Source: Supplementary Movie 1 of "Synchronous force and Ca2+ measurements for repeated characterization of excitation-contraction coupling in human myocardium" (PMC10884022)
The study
The authors keep thin slices of left ventricle from failing human hearts, removed at transplantation, in culture for 3-4 weeks. They record force and intracellular calcium (with the ratiometric dye CalRed) together while the slice is electrically stimulated in its culture chamber.

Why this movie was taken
It is the bright-field view of a living slice under programmed stimulation; separate movies cover calcium fluorescence and force. Grey levels here are transmitted light, not a calcium signal. The frame has an upper, brighter panel and a lower, darker panel showing the same field. They are probably the two outputs of the image splitter used for dual-wavelength imaging (525 and 670 nm filters), but the paper does not say which is which. 20x objective; scale bar 135 µm. The printed clock runs from 0 to 2040 ms; many file frames are repeats. The stimulation rate is not given for this movie (the protocol uses 0.5-2 Hz). No drug treatment is mentioned.

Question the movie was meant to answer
How does the tissue behave in bright field during programmed electrical stimulation, and does its position in the field change over time?

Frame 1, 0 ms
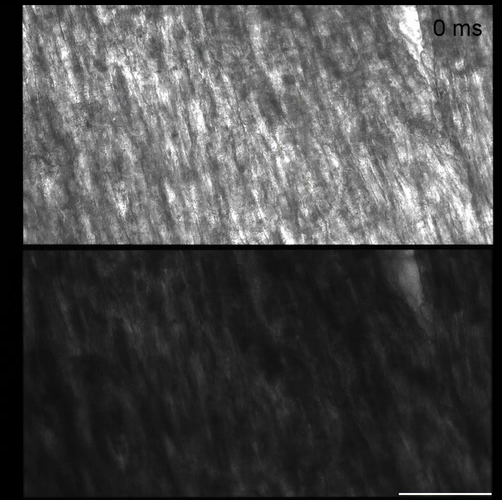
The failing human ventricle here survives as a thin living slice, with cardiomyocytes packed end to end and side by side into roughly parallel bundles, seen as streaks all running along one steep axis. That shared axis matters because shortening should act mainly along it, so the cells' small forces add up. The elongated bright cleft that tapers between bundles transmits more light in both panels, so it probably holds little muscle: a split in the interstitium or a vessel cut obliquely. It will serve as a landmark for tissue movement.

In working myocardium, a stimulus depolarises the cells and gap junctions spread the action potential. Calcium entering through L-type channels triggers release from the sarcoplasmic reticulum, and calcium binding to troponin lets myosin pull on actin. Relaxation follows as SERCA and the sodium-calcium exchanger remove calcium. In failing hearts, release is often weaker and removal slower.

Pacing will test whether this slice still contracts, and whether it returns to the same place after each beat. The sharp fibre edges show that the tissue is not moving fast, which fits diastole, but one frame cannot exclude a pause at peak shortening. Transmitted light reports structure and motion, leaving calcium unseen.

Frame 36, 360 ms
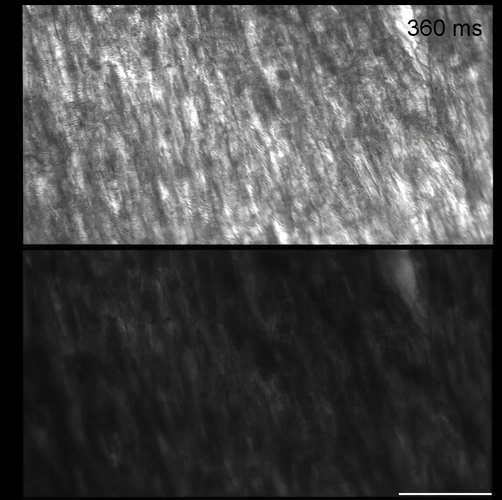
The slice has probably begun to contract. It stays at rest through 340 ms, which supports the earlier reading of diastole, then is displaced by about 10 µm at 360 ms. Bundles and cleft have shifted the same way, obliquely, with similar parts along the fibre axis and across it. Such a largely shared shift means this patch is mostly being carried by pull from the rest of the slice, so its size does not measure local shortening.

Underneath that transport the patch is also starting to deform: it is about 1% shorter along the fibres and about 1% wider across them. Shortening along the fibres with widening across them is what contracting muscle of constant volume would do, so the cardiomyocytes here probably take part and are not only passengers.

Fine fibre detail has softened, most in the bundles beyond the cleft's tip. Motion during exposure could do this, as could tissue thickening out of focus.

The abrupt start after stillness fits a triggered twitch, with calcium-activated myosin now pulling, better than slow drift. No stimulus mark is visible, so a single bump to the chamber remains possible until the tissue returns or repeats.

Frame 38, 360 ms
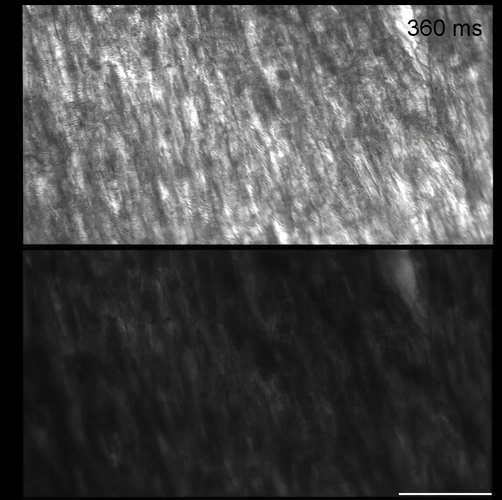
The slice has had no time to do anything here: the clock still reads 360 ms, and every bundle, the cleft and the fibre texture are unchanged, so this is the same instant shown again. The stillness therefore cannot be read as a held contraction or a plateau of force, and it does not help separate a paced twitch from a bump to the chamber.

At this instant the cardiomyocytes are probably still in the mechanical part of a beat, with calcium-bound troponin letting myosin cycle on actin, but neither the calcium nor the force can be seen. The next informative sign will be whether the bundles and cleft return to their resting place. A smooth return over a few hundred milliseconds would fit relaxation as calcium is cleared, whereas a lasting offset would point to slippage or drift of the slice.

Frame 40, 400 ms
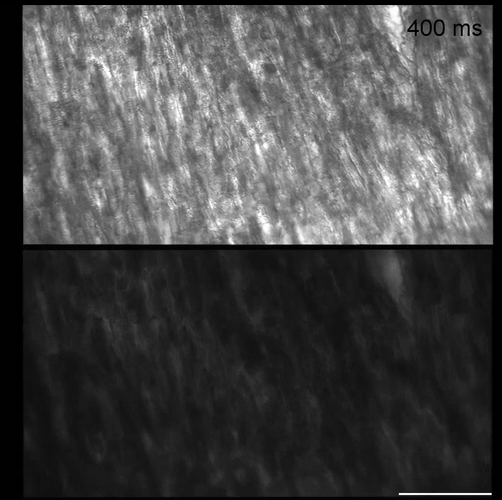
The slice is most likely still in the rising phase of its twitch. Bundles, cleft and the dark bodies among the fibres have together moved about 23 µm further in 40 ms, again obliquely, with nearly equal parts along and across the fibres. This is about twice the first displacement, so it is not a simple return to rest. About 14 µm of it falls in the first 20 ms and 9 to 10 µm in the second, so the pull is beginning to level off, perhaps as active force comes into balance with elastic recoil.

The patch is still mainly being carried, probably by contraction elsewhere pulling through shared collagen and cell junctions. Local shortening has nevertheless grown to about 3% along the fibres, with about 2% widening across them, so cardiomyocytes within the field are probably shortening too. It is stronger in the bundles beyond the cleft's tip than in those beside the cleft.

Fine detail is still soft. Smooth, sustained motion with a muscle-like change of shape favours a twitch over a brief knock, but only recovery or repetition will settle it.

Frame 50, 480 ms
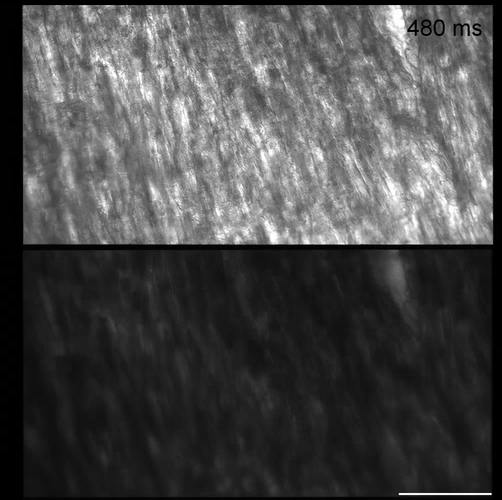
The slice has passed its furthest excursion and is starting to relax. Bundles, cleft and dark bodies crept about 4 to 5 µm further, to about 38 µm from rest, turned around 420-440 ms, then reversed and were already inside their 400 ms distance by 460 ms. The return gathers speed, with about 8 µm in the last 20 ms against 5 µm in the 20 ms before.

The patch's own shape recovers sooner than its position. Its shortening along the fibres peaked at about 3.4% near 400-420 ms and has fallen to about 1.2%, while over 60% of the displacement remains. The local fibres are therefore re-lengthening while the surrounding tissue still holds the patch aside.

Such a rounded turn would arise if calcium were being pumped and exchanged out of the cytosol: fewer cross-bridges form, and stretched titin, collagen and neighbouring tissue draw the patch back. Displacement is not force, however, so peak tension need not coincide with this turning point.

Fine detail stayed soft even at the turn, where the tissue barely moved, so exposure blur is not the main cause; thickening or a shift out of focus is more likely. Reversal argues against one-way drift, but an elastic rebound from a bump is not yet excluded.

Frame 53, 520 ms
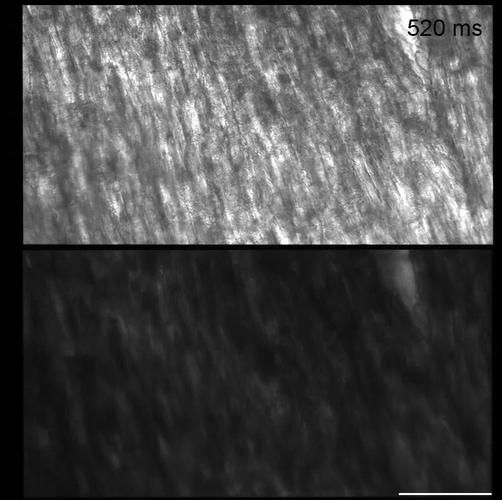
The slice is in the fast part of its return, which supports relaxation after a twitch. Bundles, cleft and dark bodies moved back together by about 16 to 17 µm in 40 ms, with slightly more across the fibres than along them. The pace peaked near 9 µm per 20 ms around 500 ms and has begun to ease, and about four fifths of the excursion is now recovered.

Cross-bridges are probably detaching as SERCA and sodium-calcium exchange lower cytosolic calcium, while stretched titin, collagen and attachments supply the recoil. The patch returns at about two thirds of its fastest outward speed, the usual asymmetry of a twitch, in which activation is quicker than relaxation.

Shortening along the fibres has fallen to about 0.3%, close to resting length, so what remains is mostly the patch's position and not its shape. That position depends on the surrounding tissue, so its speed does not show how fast these failing cardiomyocytes clear calcium.

Fine detail is only beginning to sharpen. Complete recovery is not yet shown, and only a repeat would tie the motion to pacing.

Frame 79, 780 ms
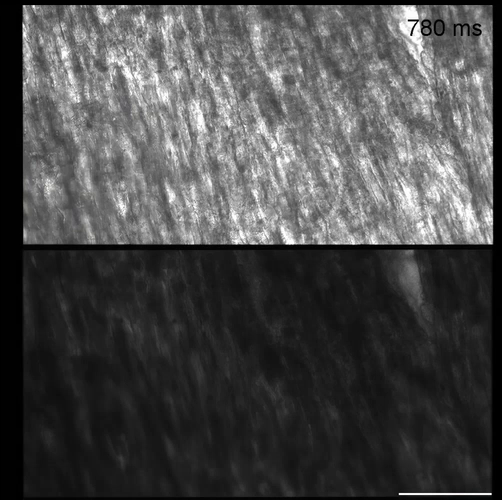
The slice has finished its mechanical relaxation and come to rest. Bundles, cleft and dark bodies travelled about 7 µm further back together, this time mostly across the fibre axis. Nearly all of this came by 560 ms, with a last 1 µm by about 600 ms, then almost no movement through 780 ms. The patch is within half a micrometre of its starting place and its shape has recovered too, so lasting slippage is unlikely.

The slowing fits a dwindling pool of attached cross-bridges as SERCA and sodium-calcium exchange keep cytosolic calcium low, with elastic recoil fading as titin and collagen near resting length. Fibre edges and fine texture are crisp again, as expected of still tissue back in its focal plane.

Movement lasted roughly 250 ms, plausible for a human ventricular twitch, and it settled without overshoot or ringing, which weakens the bump explanation. The stillness is probably diastole, although residual tension or calcium would be invisible here. A second, similar excursion would tie it to pacing.

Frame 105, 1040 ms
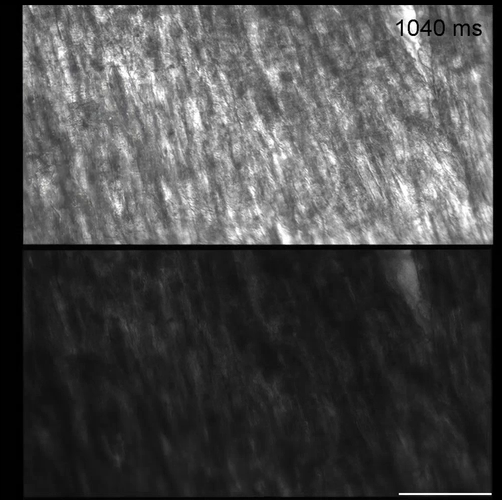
The slice has begun a second excursion, which makes electrically triggered contraction the best reading and a single bump to the chamber unlikely. The tissue rested through 1020 ms, creeping by no more than half a micrometre, then bundles, cleft and dark bodies shifted together by about 6 µm by 1040 ms. This first step runs somewhat more along the fibres than across them, and the patch is already about 0.6% shorter along its fibres, so local shortening starts with the displacement and not after it.

The two onsets lie about 660-700 ms apart, equivalent to roughly 1.4-1.5 Hz, which falls within the protocol's pacing range. Two beats cannot establish a rhythm, and without a stimulus mark spontaneous beating remains possible.

Underneath, a new action potential has probably triggered calcium release, and myosin is pulling again. The preceding stillness would have given SERCA time to refill the sarcoplasmic reticulum and the L-type channels time to recover.

Fibre edges are only just starting to soften, again most in the bundles beyond the cleft's tip.

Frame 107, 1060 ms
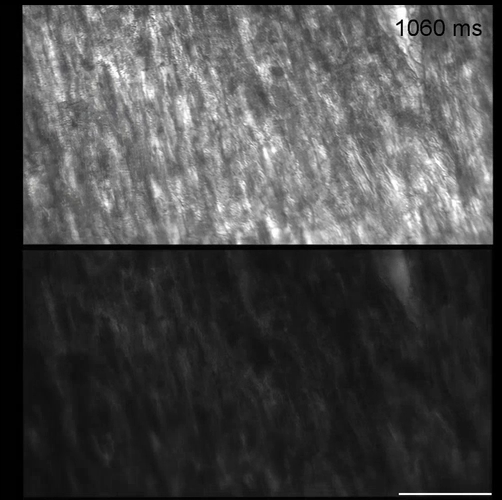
The slice is now in the steep upstroke of its second contraction. In 20 ms the bundles, cleft and dark bodies moved together by about 16 µm, against about 6 µm accumulated by 1040 ms. The direction is the same as in the first beat, an oblique path with about equal parts along and across the fibres. Motion that starts gently and then accelerates would fit cross-bridge recruitment as calcium rises, with slack and elastic links being taken up first, but only displacement and deformation are visible.

The patch itself is now about 2% shorter along its fibres and nearly 2% wider across them. Both the distance and the deformation are close to those of the first beat at a similar stage, so the same mechanical path is being repeated. Transport by surrounding tissue still accounts for most of the movement.

Fine detail has softened sharply, most in the bundles beyond the cleft's tip. At this speed motion during exposure probably contributes, although the first beat stayed soft at its turning point too, so thickening or a focus shift is also likely.

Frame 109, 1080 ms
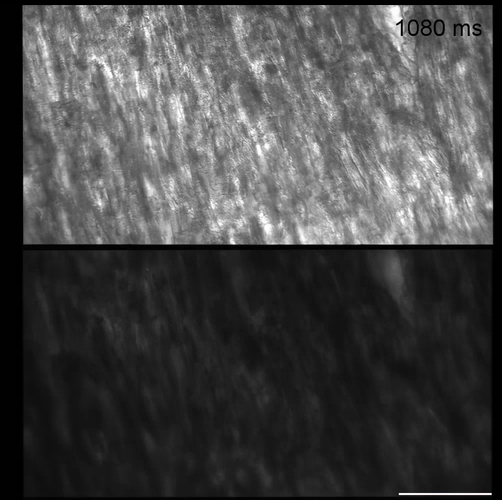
The slice is still contracting, but its second twitch is now losing speed. Bundles, cleft and dark bodies moved together by about 10 µm in 20 ms, against about 16 µm in the step before, with similar parts along and across the fibres. Cross-bridge force is probably approaching balance with stretched titin, collagen and attached tissue, although displacement cannot show whether tension or calcium has peaked.

The total excursion is now about 32 µm, slightly short of the 34 µm reached at 400 ms in the first beat. Matching the two upstrokes gives a cycle of roughly 680-690 ms, or about 1.5 Hz, a tighter estimate than from the onsets. So similar a path suggests comparable activation in the two beats, while spontaneous beating is still not excluded.

The patch is about 3% shorter along its fibres and 2% wider across them. The same change was seen in the first beat and was absent at rest, so this is real local shortening, probably by cardiomyocytes in the field as well as by the tissue that carries them.

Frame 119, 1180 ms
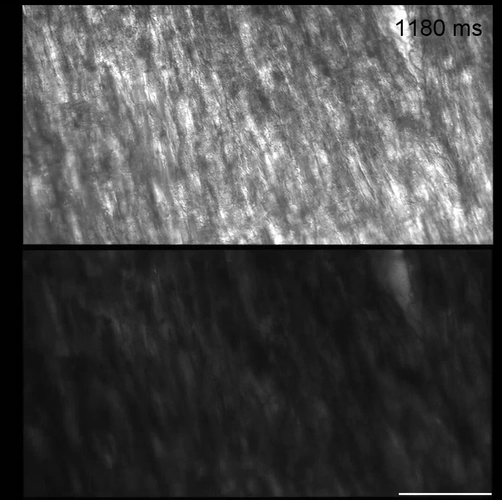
The slice has turned from its second contraction into relaxation. Bundles, cleft and dark bodies together crept about 6 µm further by 1120 ms, nearly all of it by 1100 ms, then reversed, regaining their 1080 ms distance by about 1145 ms. The last 20 ms alone returned them about 9 µm, so recoil is now fast and slightly over half the excursion is recovered.

The turning point, near 38 µm, falls about 685 ms after that of the first beat. Onset, turning point and early return thus recur with similar timing, strengthening the case for regular pacing, though still from two beats.

Underneath, SERCA and sodium-calcium exchange are probably lowering calcium, so cross-bridges detach and stretched titin, collagen and attached tissue pull the patch back. As in the first beat, the patch's shape recovers ahead of its position: shortening along the fibres has fallen from about 3.4% to 0.7%. The local fibres are thus nearly back to length while surrounding tissue is still returning, so the speed of the whole patch is not the cardiomyocytes' own relaxation speed.

Fine detail stayed soft through the near-standstill, which again favours thickening or a focus shift over motion blur.

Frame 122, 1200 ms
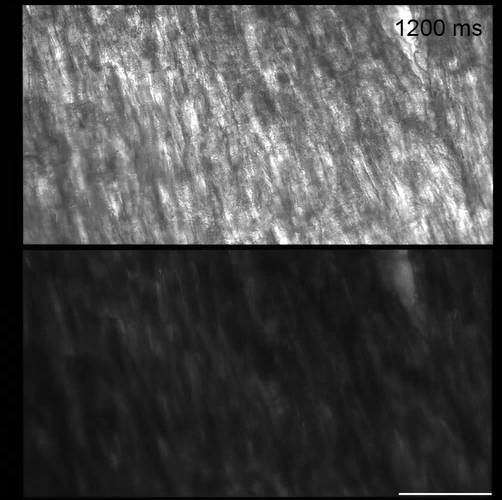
The slice is still relaxing from its second contraction, and its recoil is starting to ease. Bundles, cleft and dark bodies moved back together by about 8 µm, slightly less than in the preceding 20 ms, with more of it across the fibres than along them. About three quarters of the excursion is now recovered, and shortening along the fibres is down to about 0.3%.

An easing return suggests that the recoil of stretched titin, collagen and attached tissue is weakening as they approach resting length, against viscous drag and the remaining cross-bridges. SERCA and sodium-calcium exchange are probably still lowering calcium.

Both the speed and the distance left resemble the first beat at 520 ms, about 680 ms earlier. Relaxation therefore repeats as well as the upstroke, which favours regular pacing, although regular spontaneous beats could look the same. Whether the patch regains its resting position a second time remains to be seen.

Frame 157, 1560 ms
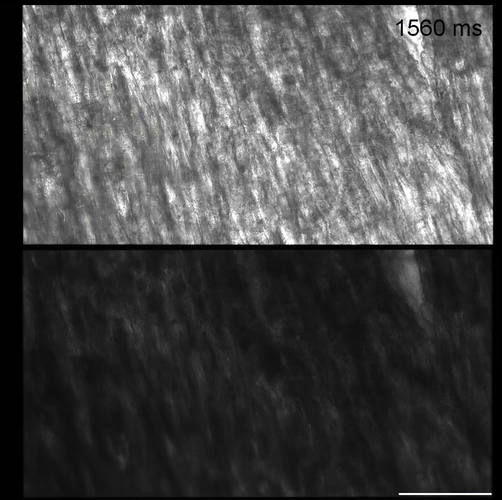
The slice has completed its second mechanical relaxation and is at rest, probably in diastole. Bundles, cleft and dark bodies moved back together by about 9 µm, mostly across the fibre axis. Nearly all of this came by 1280 ms, with less than 1 µm more by about 1380 ms and almost no movement after that. This puts the patch within half a micrometre of its resting place for a second time, with its shape recovered, so neither beat left a measurable slip or drift.

Recoil probably faded as titin, collagen and attachments neared their resting length and few cross-bridges remained. While the cells look idle, SERCA is probably keeping the sarcoplasmic reticulum filled for the next release, though calcium and residual tension are unseen.

Fine texture is crisp again, linking the softening to each beat. If the cycle of about 685 ms holds, a third excursion should begin near 1700 ms, though it could not by itself distinguish pacing from regular spontaneous beating.

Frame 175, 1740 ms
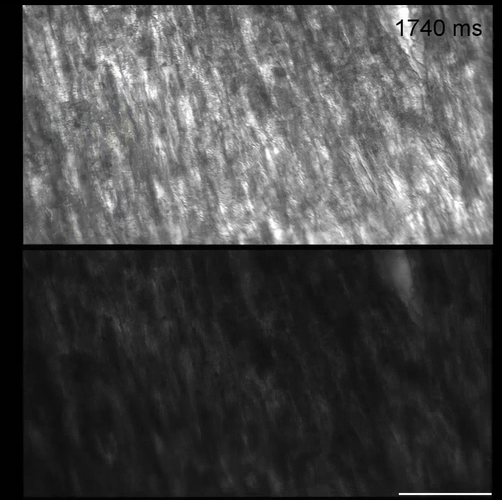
The slice has started a third contraction, about when the cycle of the first two beats predicted. Its cardiomyocytes were mechanically quiet through 1700 ms and had shifted about 2 µm by 1720 ms. Bundles, cleft and dark bodies then moved together to about 18 µm from rest by 1740 ms, slightly more along the fibres than across them, with about 1.6% shortening along the fibres. That is short of the 21-22 µm reached at 1060 ms in the second beat, so this cycle is about 680-690 ms.

Three evenly spaced beats make electrical pacing near 1.5 Hz more likely, though regular spontaneous beating would look alike. The sarcoplasmic reticulum has probably refilled enough between beats to support a similar calcium release, with calcium-activated myosin pulling again.

Fibre edges have softened once more, again most in the bundles beyond the cleft's tip, where local shortening was also greatest at the first beat's peak. Stronger thickening there is a possible reason, although a beat-linked focus change could also favour that area.

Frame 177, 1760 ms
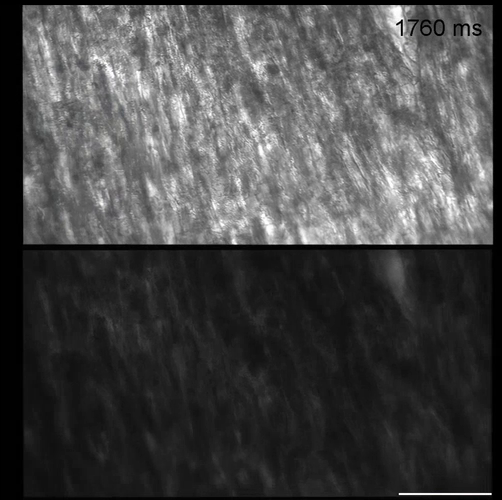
The slice is still contracting in its third twitch, but the motion is already slowing. Bundles, cleft and dark bodies moved together by about 11 µm in 20 ms, against roughly 16 µm in the step before, with similar parts along and across the fibres. That slowing matches the second beat at 1080 ms, and the total of about 29 µm from rest falls just short of the 32 µm reached then, so the cycle of 680-690 ms holds.

Calcium-activated cross-bridges are probably still pulling, with stretched titin, collagen and attached tissue taking up more of the load. Three similar upstrokes suggest calcium release and myofilament activation are steady from beat to beat, with no hint here of strong alternation between large and small beats. Peak excursion has not been seen, however, and displacement is only an indirect sign of force.

The patch has shortened about 3% along its fibres and widened about 2% across them, as in the earlier beats. Local contraction therefore repeats along with the transport of the patch by its surroundings.

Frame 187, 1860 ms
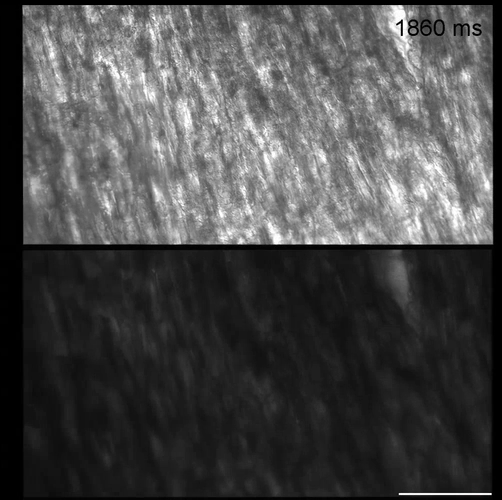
The slice has passed the peak of its third contraction and is relaxing again. Bundles, cleft and dark bodies together moved about 7 µm further by 1780 ms, nearly stopped by 1800 ms, then reversed. They were back inside their 1760 ms distance by 1840 ms, and the last 20 ms alone returned them about 8-9 µm, leaving about half of the excursion recovered.

The peak, again near 38 µm, falls about 685 ms after the second. Three similar peaks now argue against marked mechanical alternation, suggesting steady calcium release and reuptake, though neither is seen.

The return does not retrace the way out. At the same offset across the field the tissue is about 5 µm further back along its fibres than on the way out, because the along-fibre part recovers first. Local shortening has dropped from 3.4% to 0.8% while half the displacement remains, so the fibres here probably relax before the tissue that carries them; viscous lag or regions relaxing at different times could both cause this.

Fine detail is still soft in both panels, which fits thickened tissue or a focus shift that outlasts the peak.

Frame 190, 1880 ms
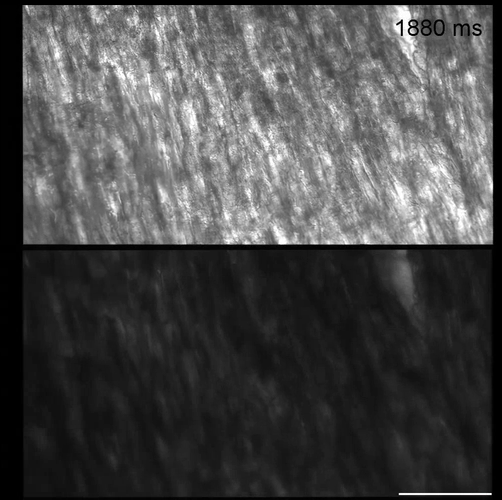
The slice is still relaxing from its third contraction at a steady pace. Bundles, cleft and dark bodies moved back together by about 9 µm in 20 ms, close to the step before, leaving roughly 70% of the excursion recovered. That nearly matches the second beat at 1200 ms, about one cycle earlier, so the return repeats as well as the peak.

Cytosolic calcium is probably still falling as SERCA and sodium-calcium exchange work, while recoil of titin, collagen and attached tissue is balanced by viscous drag and the remaining cross-bridges. Shortening along the fibres is down to about 0.5%, so the patch has almost its resting shape and is mainly still being carried.

This step ran obliquely, with similar parts along and across the fibres, but the along-fibre part is now nearly used up and most of the remaining offset lies across the fibres. Tissue beside this patch may therefore be the last to let go, though that is a guess.

Fine detail has begun to sharpen but is not yet as crisp as at rest. A third return to rest is not yet shown.

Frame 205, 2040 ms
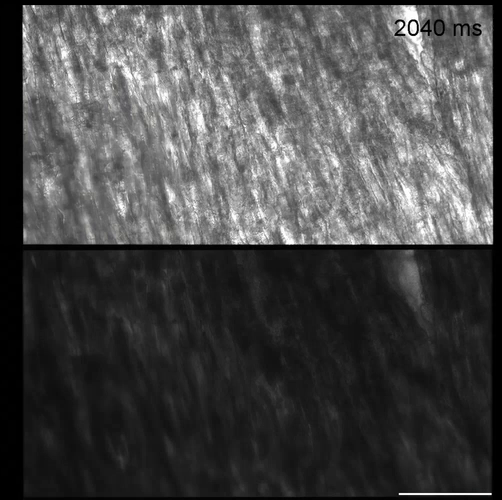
The slice has completed a third mechanical relaxation and is resting, probably in diastole. Bundles, cleft and dark bodies moved back together by about 10-11 µm, mainly across the fibre axis. Most of this came by 1920 ms, with 1-2 µm more by about 1960 ms and no clear movement to 2040 ms. As recoil of titin, collagen and attachments faded, few cross-bridges probably remained; calcium and residual tension are unseen.

All three beats returned the patch to within half a micrometre of rest and to its resting shape. Its position therefore changes by about 38 µm in each beat, but without measurable lasting drift over two seconds. Calcium read from a fixed spot would sample different cells during a twitch, and ratioing would only partly correct that.

Fibre edges are crisp again, so the softening follows the beat; whether it is mainly thickening or a focus shift stays open. Regular timing near 1.5 Hz favours pacing, but without a stimulus mark cannot prove it.

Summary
In this failing-heart slice, cardiomyocytes in parallel bundles contract and relax together while collagen, cell junctions and attachments transmit their pull. The slice rested through 340 ms, was displaced by 360 ms, reached about 38 µm near 420-440 ms, and was still by about 600 ms. Similar excursions began near 1030 and 1710 ms, peaked near 1110 and 1800 ms, and ended by about 1280 and 1960 ms. The movie continues past the last note to about 6 s, with six more such beats, the last still returning at the end. All nine keep a cycle of about 685 ms (near 1.5 Hz) and peaks of 37-38 µm, with no large-small alternation.

In working myocardium, an action potential triggers calcium release, calcium lets myosin pull on actin, and SERCA and sodium-calcium exchange then allow relaxation. The excursions fit that sequence, but calcium and force are unseen. Most of the motion is transport, about 25 µm along and 28 µm across the fibres. Within the patch the tissue also shortens about 3.4% along its fibres and widens about 2%, then recovers, as contracting muscle would.

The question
Yes: the slice makes repeated, regular, twitch-like excursions, and its position changes by about 38 µm within each beat (compare 0 ms with 420 and 1120 ms). It returns to within half a micrometre each time (0 and 2040 ms, and later rests), so there is no measurable lasting drift over about six seconds. Drift over minutes or weeks cannot be judged.

This movie carries no stimulus mark, so it cannot show that each beat was triggered, although nine even cycles and the legend's programmed stimulation make pacing very likely. The paper's separate force movie (legend: 0.5 Hz) shows one twitch after each stimulus mark. Times rest on the printed clock: 685 ms is close to, but not exactly, 1.5 Hz pacing, and the calcium movie's clock gives about 1.23 s per beat.

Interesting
The patch's shape recovers before its position. At 480 ms about a third of the shortening is left but over 60% of the displacement, so the return loops about 5 µm away from the outward path (1760 against 1840 ms). The lag is certain; that local fibres relax before their surroundings is a moderate guess, with viscous drag the alternative. Whole-slice strain mapping with calcium imaging would separate them.

Fine detail softens in each beat, most in the bundles beyond the cleft's tip, and stays soft at the turning point (420, 1120 ms), so motion blur is not the main cause. Thickening of shortened muscle or a shift out of focus is likely; rapid z-stacks would tell. Shortening was uneven at the first peak, about 2-3% beside the cleft and 4-5% beyond its tip. Fewer living cells or more scar near the cleft could cause this: in other slices, force rose with the fraction of living cardiomyocytes (PMC10488113). Viability and collagen staining would test it.

Motion lasts only about 250 ms, leaving more than half of each cycle still. In failing human slices relaxation is slower where t-tubules are lost (PMC7083140), but contraction and relaxation speed up during the first days of culture (PMC12212253). Culture may have done so here, or displacement may end before force does. Confidence is low; force and calcium recorded in this slice at several rates, with partial SERCA inhibition, would tell.

